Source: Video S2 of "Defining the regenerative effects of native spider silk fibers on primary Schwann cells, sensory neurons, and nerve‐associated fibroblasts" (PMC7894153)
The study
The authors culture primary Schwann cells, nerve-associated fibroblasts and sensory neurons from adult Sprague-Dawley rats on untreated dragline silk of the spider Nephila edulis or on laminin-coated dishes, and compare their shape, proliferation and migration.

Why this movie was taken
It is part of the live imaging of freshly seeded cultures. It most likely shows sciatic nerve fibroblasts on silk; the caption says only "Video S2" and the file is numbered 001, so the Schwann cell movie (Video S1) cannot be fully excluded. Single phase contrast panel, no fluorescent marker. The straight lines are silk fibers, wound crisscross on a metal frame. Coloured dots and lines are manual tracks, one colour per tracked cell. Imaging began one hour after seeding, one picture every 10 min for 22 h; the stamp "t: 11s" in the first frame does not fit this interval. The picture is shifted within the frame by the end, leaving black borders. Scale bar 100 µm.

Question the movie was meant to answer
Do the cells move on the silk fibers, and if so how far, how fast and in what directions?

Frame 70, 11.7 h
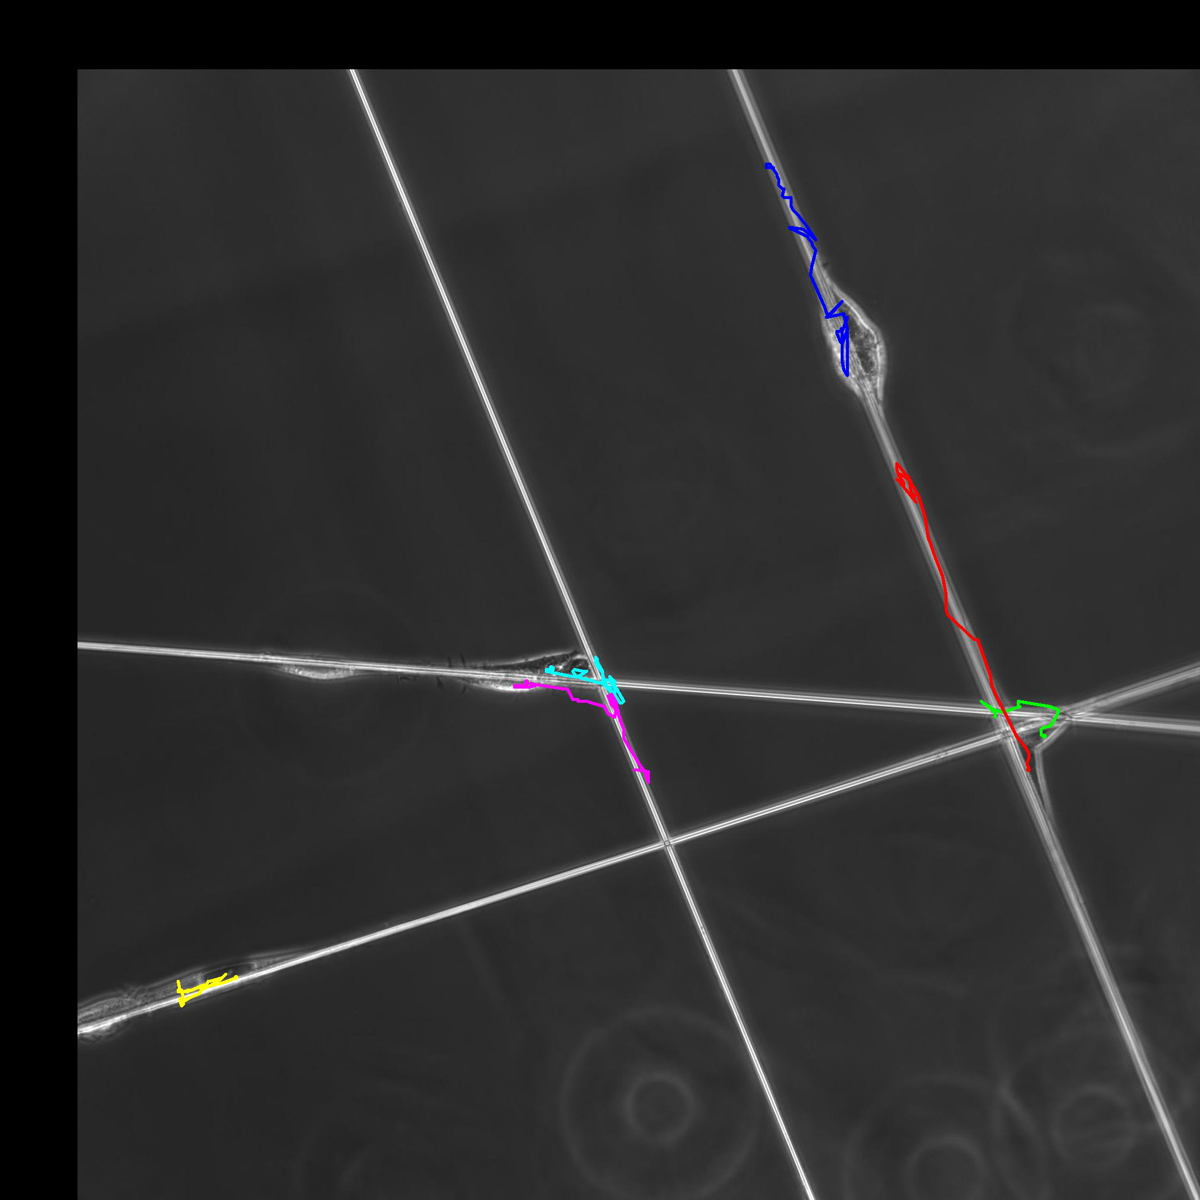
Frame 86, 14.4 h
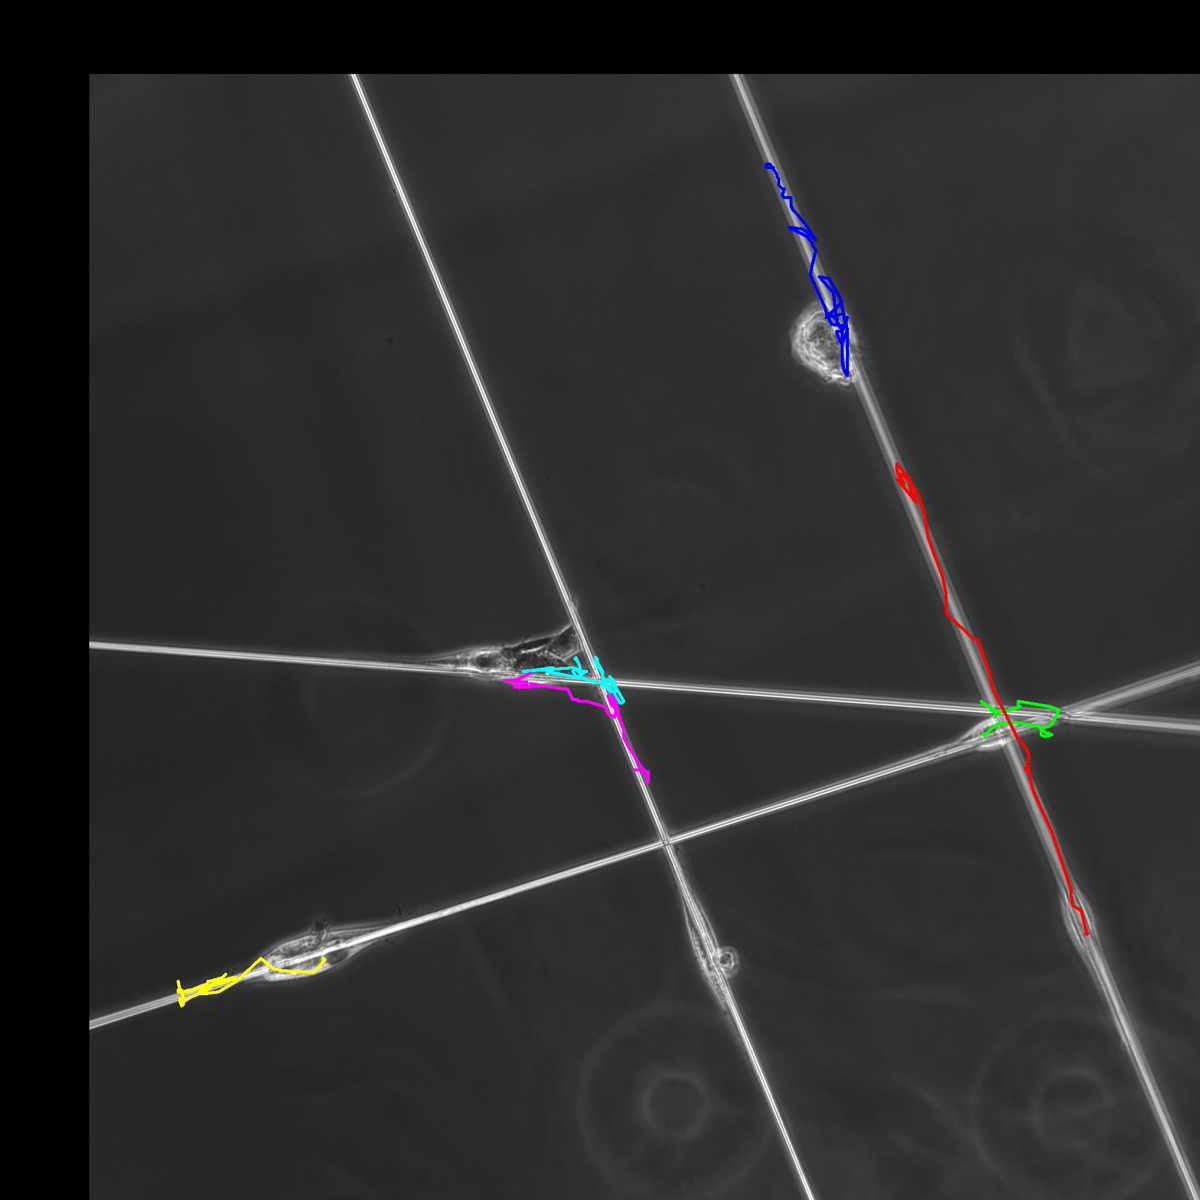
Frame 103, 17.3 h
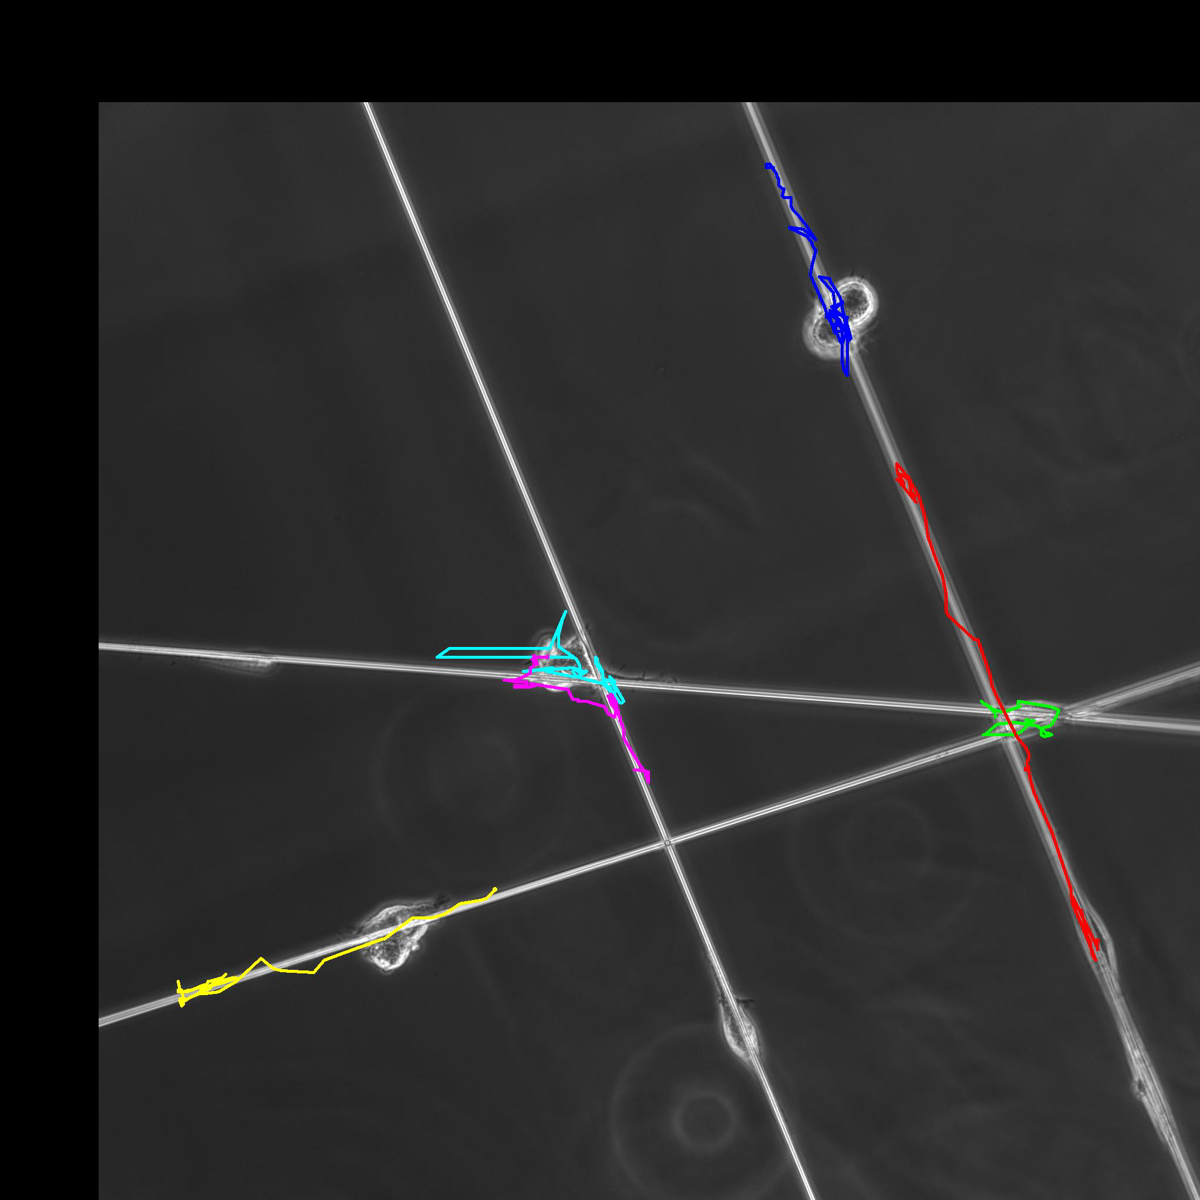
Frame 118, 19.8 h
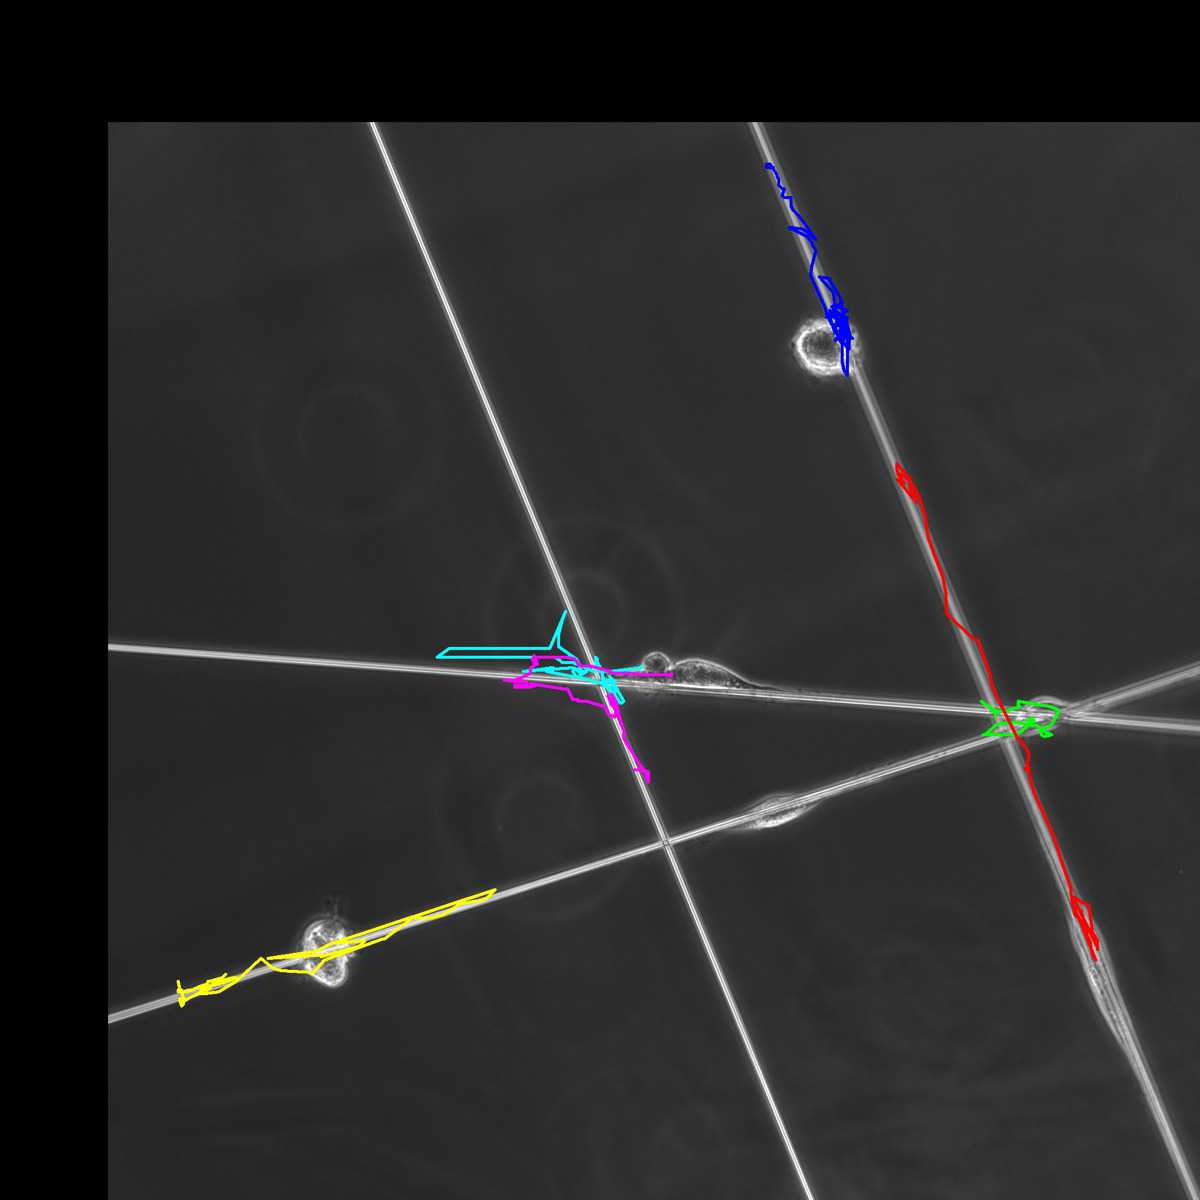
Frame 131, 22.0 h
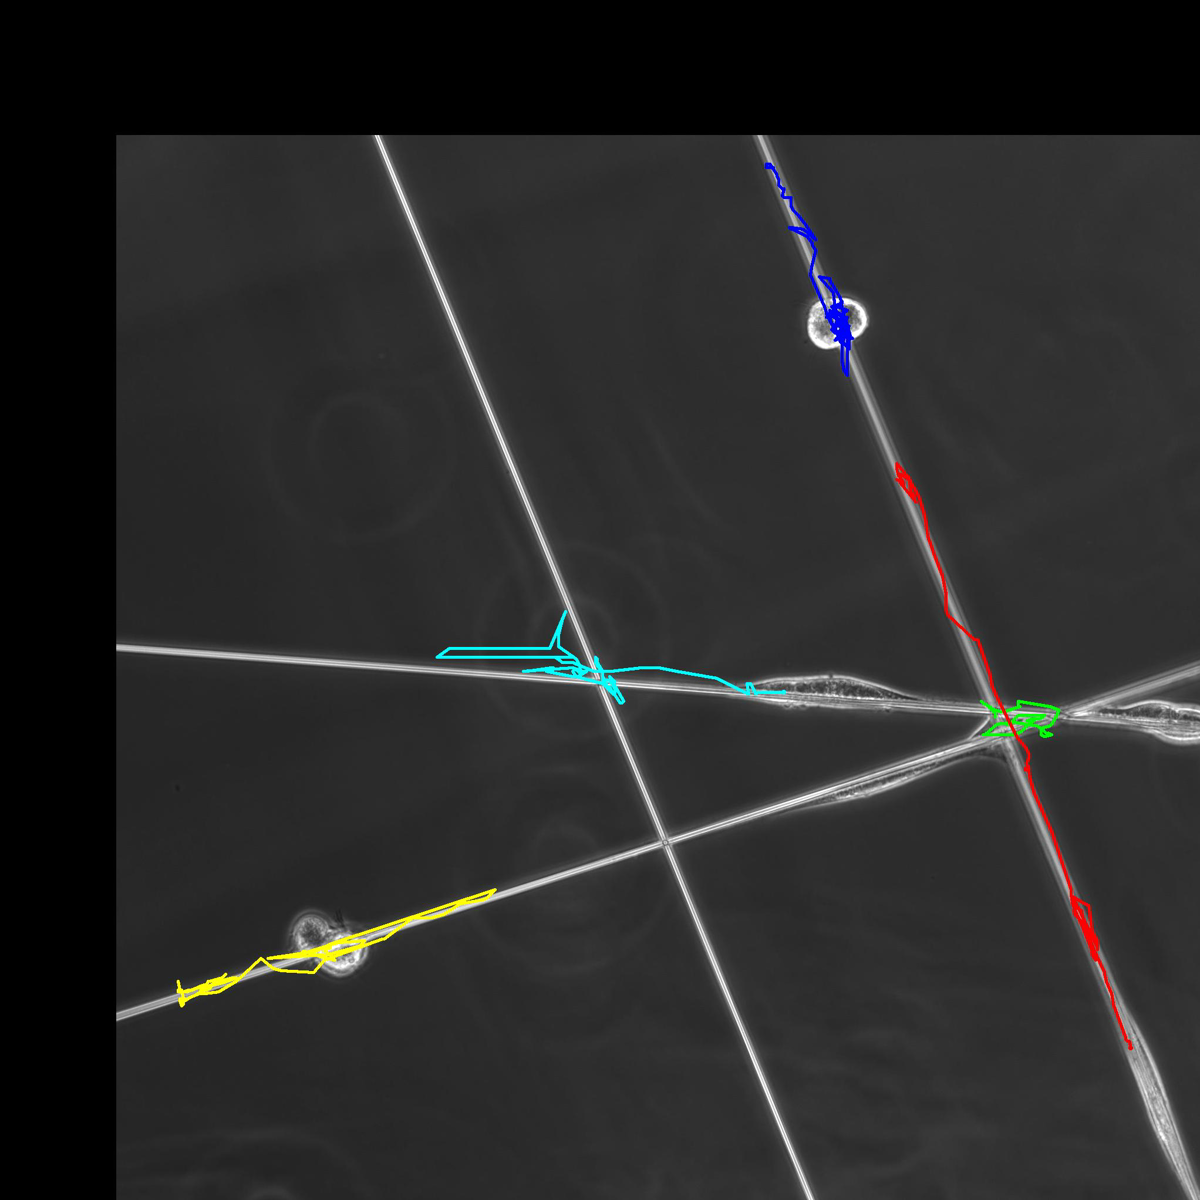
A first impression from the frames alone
Three separate stretched cells or clusters collapse almost together while others hold. Frames show the lower-fiber cluster losing its long front taper and rounding, the left-crossing cluster compacting, and the lone cell shortening, all between about 16.9 and 17.6 h, on different fibers and 100 µm or more apart. The cells at the right crossing and the elongated pair on the thick strand stay spread, and the fibers do not visibly move. An out-of-focus floating or settled cell near the lone cell changes place only slightly across this interval, whereas floaters drifted tens of µm per frame in the first hours. That argues weakly against a strong flow pulse. Inference: a brief shared cue (temperature, CO2, light, vibration along the silk) may have tipped cells already near their adhesion limit; three independent failures are also possible.

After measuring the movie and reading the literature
Two silk-bound fibroblast groups recoil from one crossing
On crossed spider silk threads, a fibroblast and a fibroblast cluster stretched toward the same crossing both sprang back from it within the same ten minutes, once in this movie, but whether they had touched could not be seen, and a third nearby cluster came apart slightly earlier.

First, the limits. There is one event, one usable movie and one picture per ten minutes. Whether the cells touched cannot be seen, and my added test did not show that they did.

The source text assigns Video S2 to nerve fibroblasts on silk. All three reported collapses are real, but only two of three coincide. The cluster on the lower fiber and the lone cell on the steep left fiber both collapse between frames 102 and 103 after five quiet frames. The cluster jumps 49 µm, then 36 µm more; the lone cell jumps 42 µm. Fiber position, focus, drift correction and an out-of-focus floater are ordinary at that step, and cells on the thick strand keep their usual pace. The left-crossing cluster starts one or two frames earlier: a bulging cell separates at frames 100-101 and is free at 102.

The two coincident cells are not spatially independent. Their fibers cross, the lone cell's process lay at or near the crossing from about frame 84, the cluster was advancing toward it, and both recoil away from it. This suggests contact inhibition of locomotion. In fly hemocytes, colliding partners retract simultaneously, resembling recoil described in chick fibroblasts. Fibroblasts in soft fiber matrices also stall and jump after adhesion failure, though here the silk shows no lasting displacement.

Measurements against this reading matter. At frame 102 the cluster's front was still 28-34 µm from the crossing. Faint processes had come within about 7-9 µm at six earlier frames without recoil. By eye, only about one in eight meetings in this movie gave two-sided recoil; most merged or passed. Chance is nearly as good: isolated collapses occur elsewhere, and shuffled times give a same-frame pair in 10-49% of trials.

The first reader's brief shared cue is not supported: bystanders hold, the third event starts early, and Schwann cell Video S1 shows no burst at matching frames, a weak test because the same run is unproven. Without incubator and stage logs it is not excluded.

The source plots only distance and speed, and its figures on silk cultures show no such event. I file this as at most a possible new example of a known behaviour, with low interest. Imaging crossings every ten seconds with a membrane label would settle contact against chance.

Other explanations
(1) Independent adhesion failures coinciding by chance: about 37%. For: isolated abrupt events at 37->38 and 47->48 (fiber A) and 91->92 (thick strand). With 5-10 events a same-frame pair somewhere occurs in 10-49% of shuffles and three within one frame in 0.7-14%. Against: the coincident pair shares a crossing and recoils from it.
(2) Brief shared cue (temperature, CO2, light, vibration): about 13%. For: three collapses in half an hour. Against: C starts earlier, thick-strand cells do not react, nothing special in fibers, focus or floaters, S1 quiet (weak). Incubator and stage logs are not available, so not excluded.
(3) Tug passed through the silk without contact: about 8%. Net fiber shift below 0.7 µm, but a transient would be missed.
(4) Missing picture or display artefact: about 2%.

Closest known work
- PMC4398973 (passages read), nearest: colliding fly hemocytes retract their lamellae simultaneously after tension builds across a transient junction; it cites sudden recoil in chick heart fibroblasts. Same: paired, same-time recoil away from each other. Differs: contact resolved, seconds sampling, many collisions, no fibers.
- PMC6414652 (passages read): fibroblasts in deformable fiber matrices stall, then jump after adhesion failure with matrix recoil. Same: stall then jump. Differs: single cells; here no lasting silk displacement is seen.
- PMC11052573 (search abstract only): Schwann cell contact repulsion.
- PMC12205308 (search abstract only): Eph-ephrin repulsion between colliding fibroblasts.
- PMC7894153 (source, opened): not reported.
Left as new: at most one candidate example with nerve fibroblasts at a silk crossing. Work on contact inhibition on suspended nanofibers is recalled, but searches did not return it.

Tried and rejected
- Contact test: front positions against bare-fiber nulls (first attempt crashed). No contact shown at frame 102, and near-approach without recoil at frames 91-100. The residues are faint, depend on the null chosen, and stop at the window edge.
- Encounter count by eye: about 8 meetings, 1 two-sided recoil. Not blinded.
- Stage bump, defocus, lasting fiber shift: nothing special.
- Long frame gap: bystanders steady; a single missing picture cannot be fully excluded.
- Field-wide burst: none at 102->103 in either movie; dominated by focus flicker, so only a large event is excluded.
- Kymographs of C and D wrong in a check, redone in a check. Automatic C lengths unreliable.
- Shuffle test approximate, event list hand-made and post hoc.

